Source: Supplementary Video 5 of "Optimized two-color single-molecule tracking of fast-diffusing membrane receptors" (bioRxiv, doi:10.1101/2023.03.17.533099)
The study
The authors examine how background light, cover-glass material and photobleaching affect two-color single-molecule TIRF imaging with small organic dyes, and test their protocol on membrane receptors in living cells.

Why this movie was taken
It is the tracking analysis of one channel of a two-color recording (Supplementary Video 4). Living SK-N-BE(2) human neuroblastoma cells, grown on custom N-PK51 cover glass, carry S6-tagged p75NTR receptors labelled with a mixture of Atto 488 and Atto 565, one dye per receptor. Only the Atto 488 channel is shown, in grey: bright spots are candidate labelled receptors at the basal membrane. Black areas are outside the mask applied to select the cell area. Green lines are trajectories reconstructed with u-track software; green circles presumably mark detected spots (not explained). The printed number appears to be the frame number. Integration time 40 ms, one frame every 56 ms, about 14 s in total. Original pixel size 0.16 µm; the caption gives a 5 µm scale bar, but none is visible in the frames checked.

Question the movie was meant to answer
Can single receptors be detected and followed in the Atto 488 channel on this glass, and how do they move?

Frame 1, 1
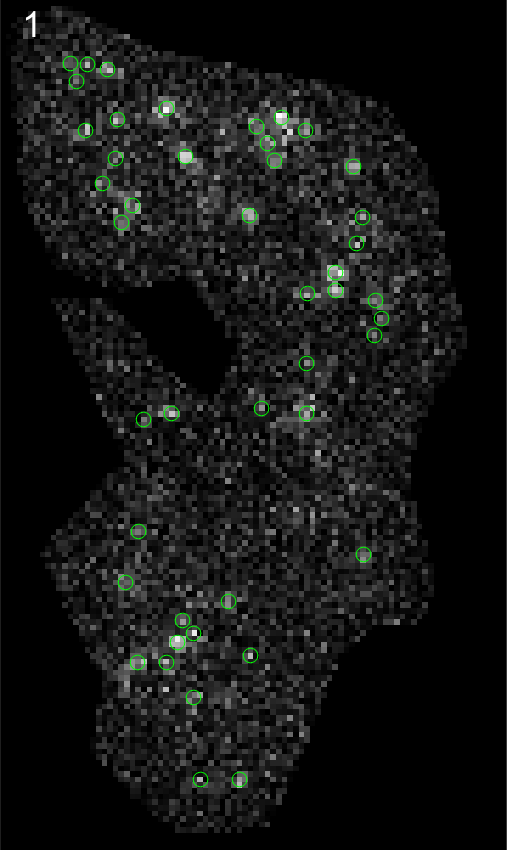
The basal membrane of living neuroblastoma cells is being sampled here, molecule by molecule, for p75NTR, a single-pass receptor that binds neurotrophins and signals through an intracellular death domain. The receptor floats in the lipid bilayer and should diffuse laterally, slowed or trapped by the cortical cytoskeleton, by partners or by endocytic sites. The S6 tag, a short peptide, carries one dye per receptor, so receptors with Atto 565 or no dye go unseen here. TIRF excites only the thin layer next to the glass, which keeps most of the cell interior dark.

At this first instant about 45 candidate receptors are detected across the masked area, which may hold one cell or several. They are unevenly spread: the upper lobe and a cluster in the lower part hold many, while the middle is sparse. Most are barely above the grainy background, and those one pixel wide could be noise. A few are much brighter, perhaps several receptors close together or in an endocytic structure, though uneven illumination or adhesion could contribute. No trajectories exist yet, so mobility is unknown. The next frames will test which spots persist, how they move, and how soon Atto 488 bleaches.

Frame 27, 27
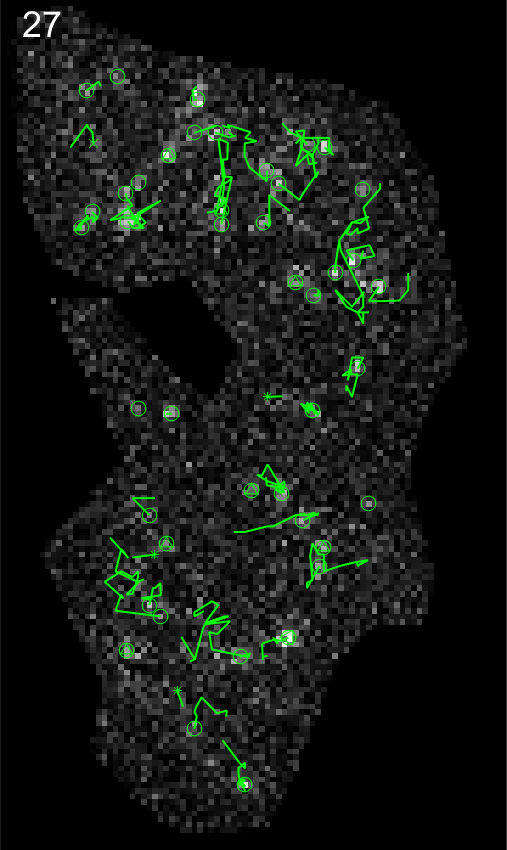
The p75NTR receptors are mostly mobile in the basal membrane. Each drawn path keeps only about the last 1.1 s, and in that time many receptors draw irregular, back-turning paths spanning roughly 1 to 2 µm. That is what free diffusion predicts: in this cell line p75NTR moves at about 0.7 µm²/s, mostly by Brownian motion (PMC11082114). The middle region, sparse at first, now contains several tracks. A minority barely move. One receptor near the narrow waist stays within about half a micrometre throughout. Across the waist, beside the dark gap, one site stays lit at the same place, and so does one at the lower tip. The cortical cytoskeleton, a partner or an endocytic site may hold them, but dye adsorbed to the glass, always present after this labelling (PMC7426934), would look the same. In the upper lobe, one path runs back and forth along a narrow line, either a confining strip of membrane or the software mixing neighbouring receptors.

Most of the bright early spots have moved or dispersed, which weakens my endocytic explanation for them. About 42 spots remain detected, so there is no clear net bleaching, although tracks also end. Bleaching, missed dim spots and receptors leaving the membrane cannot be distinguished here.

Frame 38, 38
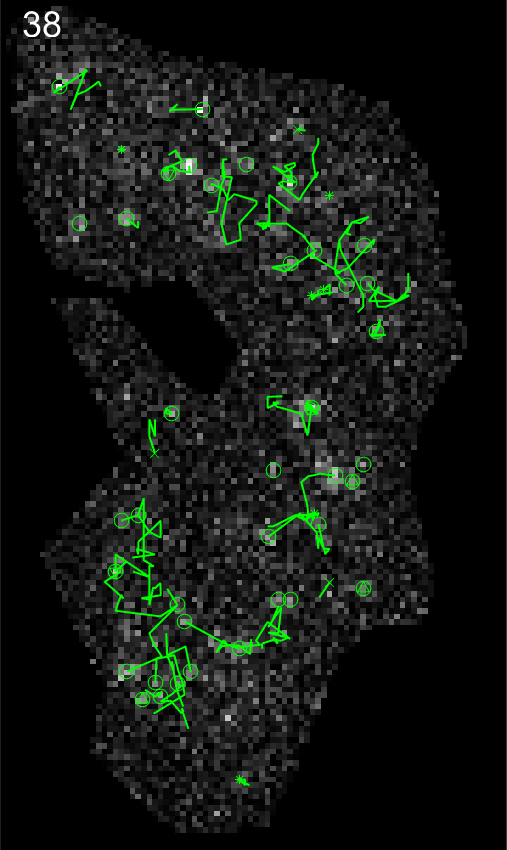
The p75NTR receptors still split into a mobile majority and a few held molecules over these 0.6 s. In the upper lobe, the path that had run along a narrow line opens sideways into a loop nearly 1 µm wide, weakening the confining-strip explanation. The two slow sites at the waist are still detected at about 2 s. At the lower tip, a receptor jitters within a pixel or two, as it has since the first frame, and is undetected only at frame 38. Two seconds in one place is far longer than a freely diffusing receptor would spend there, so it is probably held by the cortical cytoskeleton, a partner or an endocytic site, unless it is dye stuck to the glass.

Some new straight steps exceed 1 µm in one or two frames. At the roughly 0.7 µm²/s known for this receptor, about one two-frame step in twenty-five would be that long, but fewer than one single-frame step in a hundred. The slower links can therefore be real, while many of the fastest probably join different receptors or noise, especially among the crossing tracks at the lower left. About 38 spots remain detected, too small a drop to establish bleaching.

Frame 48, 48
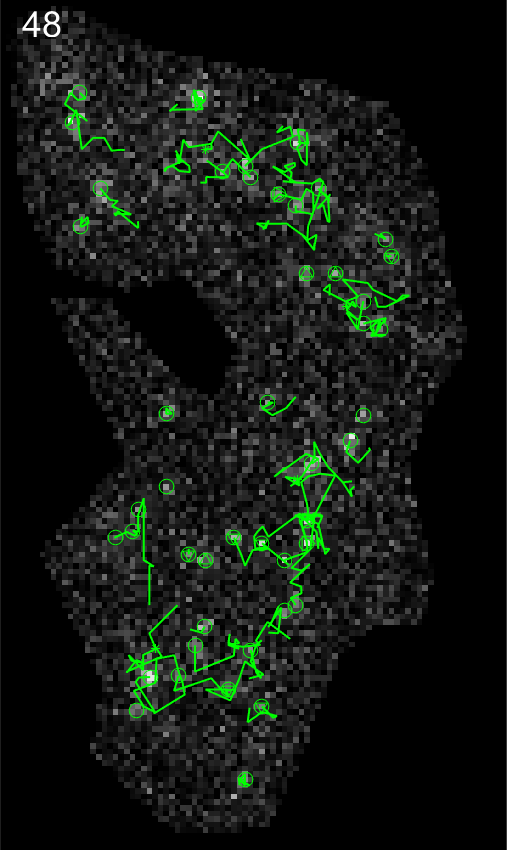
The p75NTR receptors appear able to change from free movement to near-arrest within about half a second. In the upper lobe, a receptor whose track had just included a step of nearly 1 µm now jitters within roughly half a micrometre. At the lower left, an unusually bright spot appears by frame 40 and also stays local, wandering over little more than half a micrometre. It may be receptors held together, or one slowed receptor whose light spreads less during the exposure.

The lower-tip receptor is detected again at the same site from frame 39 through frame 48, so it is still held at about 2.7 s. The waist site nearest the dark gap also persists, while the knotted track across from it ends by frame 45, through bleaching, release or missed detection.

A straight link of about 1.5 µm briefly joins two left-side tracks, again suggesting mislinking. About 45 spots are detected, so the earlier dip was not lasting bleaching.

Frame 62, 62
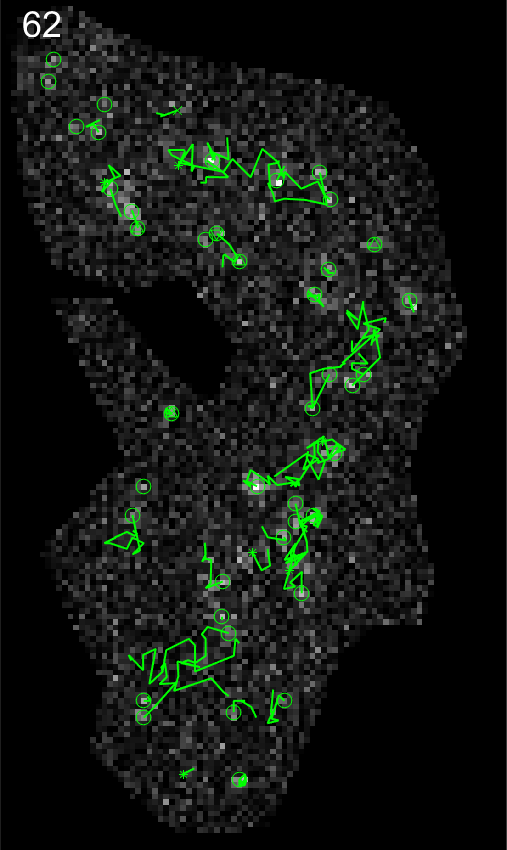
Over these 0.8 s, some p75NTR receptors change mobility in both directions while others stay held, so confinement looks reversible for part of the population. At the lower left, the bright spot that had stayed local shifts about 1 µm toward the middle of the cell by frame 55. That fits a slowed receptor set free better than a fixed cluster, though a mislink cannot be excluded. Just below the waist, another bright receptor moves about 1 µm, then stays within roughly half a micrometre from frame 53, as if caught.

The lower-tip and gap-side sites persist at about 3.5 s, so whatever holds them is more stable, perhaps an endocytic site or a cytoskeletal tether. The jittering upper-lobe track disappears, as does the tangle to its right, through bleaching, release or missed detection.

About 42 spots remain detected, but I inferred too much from such steady counts: noise and newly arriving receptors could mask bleaching.

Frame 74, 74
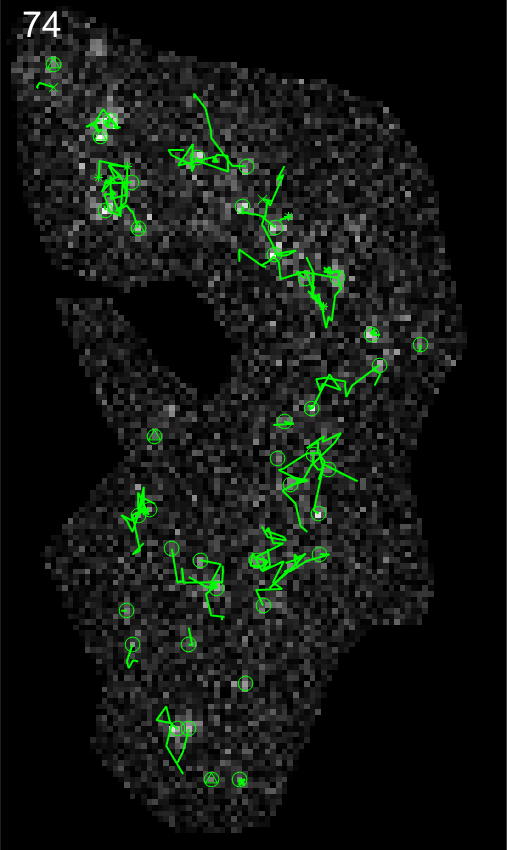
The p75NTR receptors keep exchanging between movement and local hold, while a few sites hold far longer than the rest. Over these 0.7 s, a receptor below the waist settles by about frame 66 and jitters within roughly half a micrometre through frame 74. To its upper right, the knotted track of another held receptor disappears by frame 70. The bright receptor just below the waist that seemed caught also stops being followed by frame 68. Release, bleaching or missed detection could end either.

The lower-tip and gap-side sites persist at about 4.1 s. Beside the gap, the light never leaves its pixel although the software often misses it here, and the detection about 0.8 µm away at frame 74 is a different spot or noise. In the lower middle, a receptor that appeared near frame 55 is still at its arrival site, within about a pixel. At the left of the upper lobe, several detections build a tangle about 1 by 1.5 µm, perhaps a corral set by cortical actin, or crowded receptors being mislinked.

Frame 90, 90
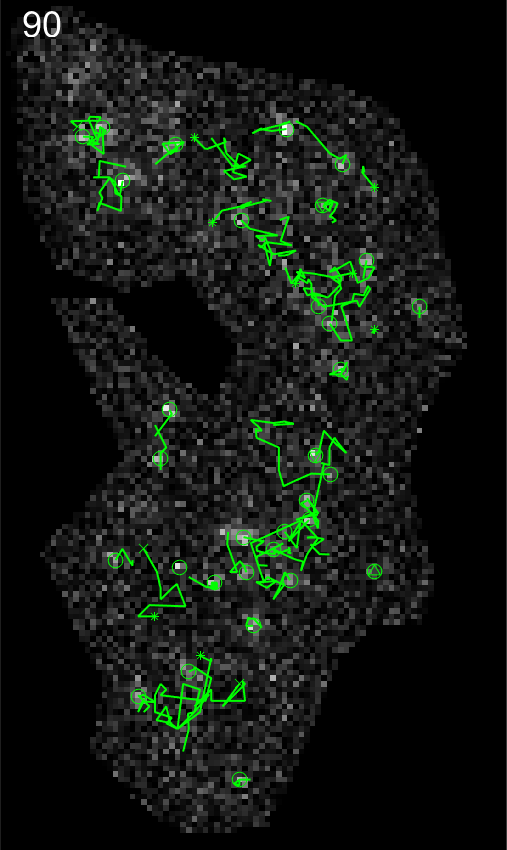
The p75NTR receptors keep trading movement for arrest over these 0.9 s, and holds now range from about half a second to several seconds. At the lower left of centre, the receptor that arrived near frame 55 has stayed at its site for nearly 2 s; the track drawn into it from the side therefore joins a different receptor or noise. At the right of the upper lobe, another jitters within roughly half a micrometre from about frame 79. The lower-tip receptor persists at about 5 s, so its anchor is probably more stable than those holding most others. By contrast, the receptor that had settled below the waist is no longer followed there by frame 79, through release, bleaching or missed detection.

The upper-lobe tangle I suggested was a corral thins by frame 79, leaving one looser path by frame 90. Paths are drawn for only about a second, so overlapping or mislinked receptors explain much of its density, though a corral remains possible.

Detections fall to about 31 in this frame but were above 40 in the one before, so this is a momentary fluctuation rather than bleaching.

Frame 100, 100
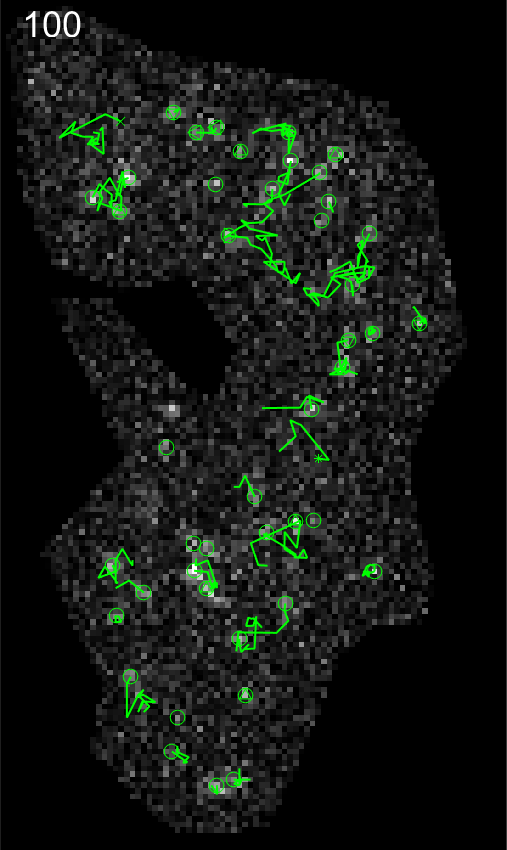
At least four p75NTR receptors stay held over these 0.6 s while others around them move. The lower-tip receptor persists at about 5.5 s; from frame 98 a second spot lies roughly half a micrometre away, so another receptor has probably arrived beside it. Receptors at the lower right and just below the upper lobe also stay local.

The site left of centre, held since about frame 55, changes most. Light spreads over several pixels around it by frame 97, and by frame 100 four detections lie within about 1 µm while the held spot itself stays put. Receptors may be gathering in one small domain, or a receptor-bearing vesicle may have come close to the glass. Fast receptors passing the held one would look similar: at this density, four detections that close occur somewhere in the cell in nearly one frame in ten by chance, and motion during the exposure smears each one.

The jittering receptor in the upper lobe loses its track by frame 93, and the tangle above the lower tip is gone by frame 97, through bleaching, release or missed detection. About 45 spots are detected.

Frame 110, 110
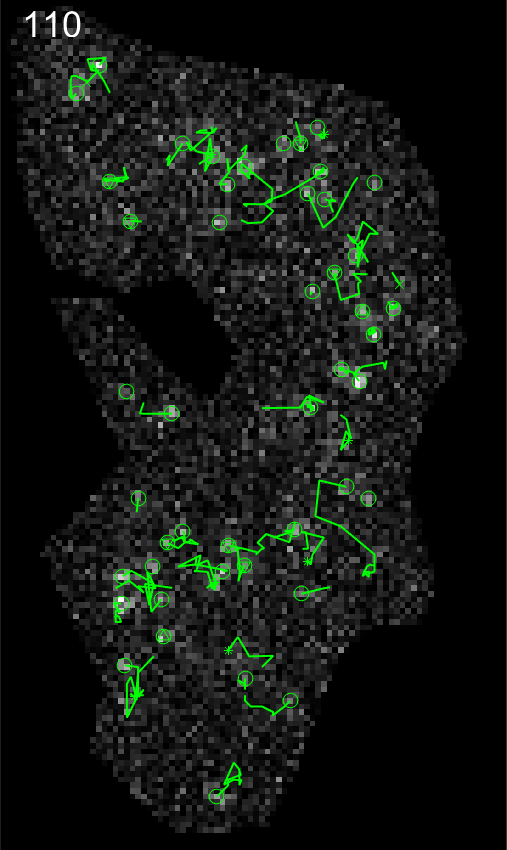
At the lower left of centre, the p75NTR receptors that had gathered move apart over these 0.6 s, but the receptor at the core remains held. The extra light shifts toward the lower right by frame 102 and breaks into separate spots by frame 105, and by frame 110 detections there lie up to nearly 3 µm apart. A spot persists at the original site. The hold is therefore lasting, whereas its companions were passing neighbours or only loosely associated, although a vesicle briefly near the glass remains possible.

Two other receptors stay held within a pixel or two, one at the right-hand side of the waist and another just below the upper lobe. At the lower tip, a hold of about 5.5 s ends: two spots side by side at frame 100 become one, which then wanders over roughly 1 µm. Either the held receptor was released, or it bleached and the newcomer remains.

The held lower-right receptor is missed by frame 102, then joined by long straight steps to spots higher up. Mislinking is likelier than sudden release. About 46 detections remain, so bleaching is still unproven.

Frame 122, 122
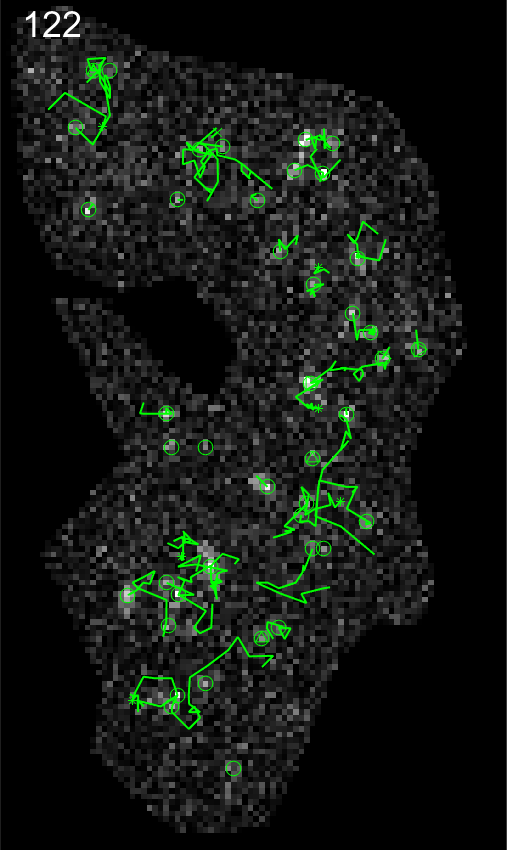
P75NTR receptors again concentrate briefly, now at the right of the upper lobe. Their light spreads over several pixels by frame 114 and is still diffuse at frame 118; by frame 122, four detections lie within roughly 1 µm. This repeats the earlier lower-left episode at another site. Loose association, a vesicle near the glass or chance crowding could each explain it.

Holding continues elsewhere. A receptor left of the waist, beside the dark gap, stays within about a pixel for these 0.7 s, and a site on the opposite side remains occupied. Near the latter, a bright receptor drifts only slightly until frame 120, then appears about 1 µm away by frame 122, consistent with release or a mislink.

The receptor wandering at the lower tip is last clear near frame 118. The site is dark by frame 120, with only an isolated detection at frame 122, so the receptor has moved on, bleached or left the illuminated layer. About 42 detections remain, with no clear net loss.

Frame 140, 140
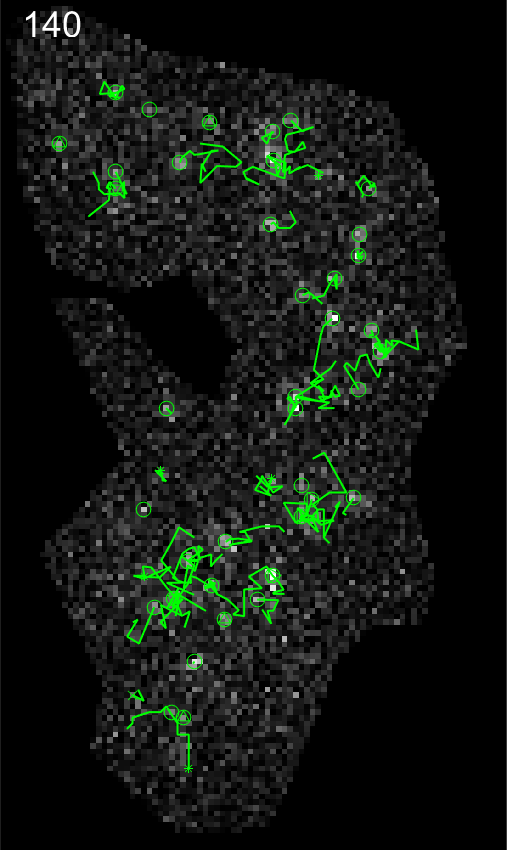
Some p75NTR receptors stay held for a second or more while others keep moving. At the right edge above the waist, bright light and detections persist at one site, building a compact knot. Just below the waist, a receptor jitters within roughly half a micrometre until about frame 137, then is no longer followed, through release, bleaching or missed detection. The spot beside the dark gap dims near frame 125, when it is missed, but stays at the same pixel throughout, so one continuous emitter fits better than successive visitors.

The upper-lobe concentration I called brief remains bright through frame 134, resolves into two to four spots that rearrange within little more than 1 µm, and shifts about 1 µm leftward by frame 140. Lasting over 1 s, it makes a momentary crossing less likely, and separately moving spots argue against a single vesicle. Receptors sharing a confining patch of membrane now fit better, though successive visitors remain possible.

The lower tip shows only sporadic detections and none at frame 140, so the site that held a receptor for over 5 s has not been steadily refilled. A straight link of nearly 2 µm above the waist is probably mislinking.

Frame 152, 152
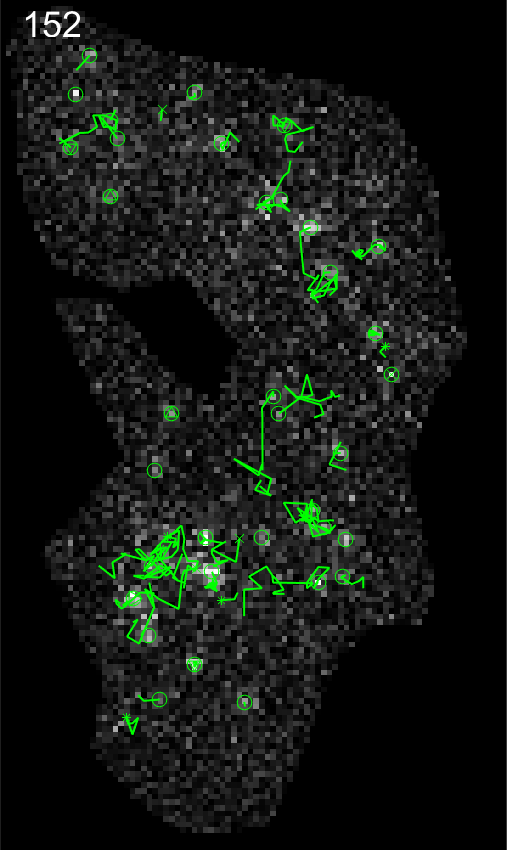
Several p75NTR receptors stay held over these 0.7 s while brighter groupings change around them. In the lower part, one receptor remains within about a pixel throughout. Another, closer to the lower-left tangle, jitters within roughly half a micrometre at the site occupied since about frame 55, now for more than 5 s, with spread light beside it at frames 146 and 152. The site beside the dark gap also stays lit.

In the upper lobe, bright light appears lower down by frame 144 and lingers there through frame 150, but the earlier bright spot is still present about 2 µm above it at frames 144 and 145. These are therefore separate receptors or small groups, not one group relocating. By frame 152 diffuse light also lies more than 1 µm away.

The receptor I called lost below the waist was only in a tracking gap: its path resumes by frame 142. The straight link of about 2 µm added by frame 150 probably joins another receptor, so release is unproven. The lower tip is briefly reoccupied, then undetected from frame 146. About 33 detections remain, within earlier swings.

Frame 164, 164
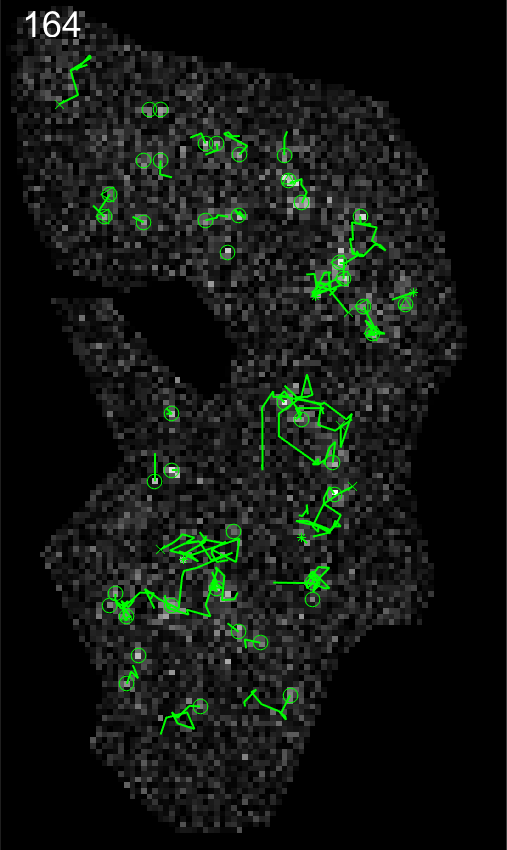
Several p75NTR receptors, or a vesicle carrying them, probably stay together at the lower left for about half a second. From frame 154 to 162 a patch of light several pixels wide moves no more than about half a micrometre, then fades by frame 164, leaving three weak detections within 1 µm. Its persistence makes the chance crowding that could explain earlier gatherings less convincing here. Dispersal, bleaching or withdrawal from the TIRF layer could each end it.

About 2 µm toward the cell centre, the receptor that arrived near frame 55 keeps its site, now for about 6 s. Near the right side of the lower part, a receptor jitters within roughly half a micrometre throughout, while the one that had stayed within a pixel lower down is lost by frame 154. The site beside the dark gap remains occupied. In the upper lobe, light brightens about 1.5 µm to the right at frame 154.

Above the waist, a polygon of straight links about 2 µm wide probably reflects mislinking. About 42 detections remain, but many new ones in the upper lobe are faint and trackless, possibly noise.

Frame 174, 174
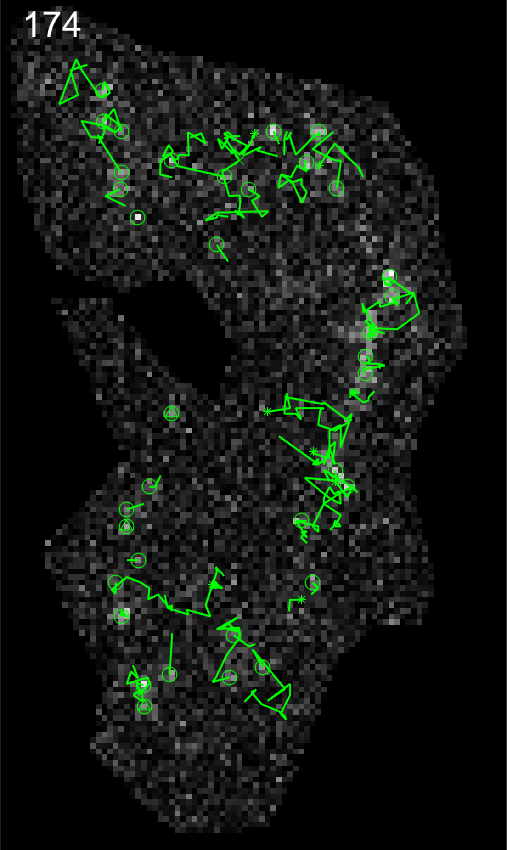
Several p75NTR receptors, or dye-bearing material near the membrane, spread along the right edge above the waist over these 0.6 s. Diffuse light brightens there by frame 171. By frame 174 it forms a strip parallel to the cell edge, with five detections strung over nearly 3 µm. Such rapid spreading suggests fast receptors blurred by the exposure, a vesicle or fold nearing the glass, or loose dye drifting past, rather than a stable cluster. Within that strip, one knotted site stays occupied almost throughout, so a hold persists as its surroundings change.

In the lower middle, one of the longest holds ends. The receptor that had kept within about a pixel since frame 55 fades at about frame 174, after roughly 6.6 s, with no spot seen moving off; bleaching or release could explain that. At the lower left, a bright receptor or small group stays within about half a micrometre from frame 169, with spread light beside it at frame 171. The site beside the dark gap stays lit.

Some upper-lobe detections I called possible noise now belong to tracks. That favours receptors slightly, but straight links of about 1.5 µm show that false joining remains likely. About 36 detections remain.

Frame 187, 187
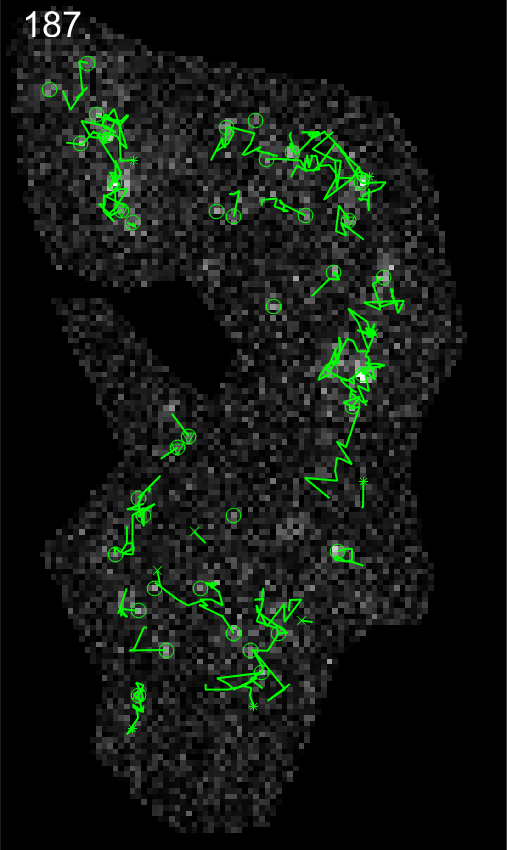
Along the right edge above the waist, p75NTR receptors, or a structure carrying them, stay concentrated over these 0.7 s. The strip remains occupied and by frames 185 to 187 its detections and brightest light gather in its lower part, inside a tangle about 1.5 µm wide. Freely diffusing dye would probably be gone within a frame or two, so that explanation now looks weaker than receptors crowded by local membrane or cortex, or a fold or vesicle near the glass.

Holding elsewhere is mostly temporary. Just below this strip, a dense tangle of tracks is reduced to one zigzag path by frame 185, and the jittering receptor beneath it is no longer followed by frame 187. The spot beside the dark gap is an exception: it stays lit at the same pixel, although it is missed at frames 185 and 187. The detections about 0.8 µm away at frame 187 are therefore other receptors or noise, not this one released.

On the left of the upper lobe, tracks interweave in a band nearly 3 µm long, probably including false joins. About 38 detections remain.

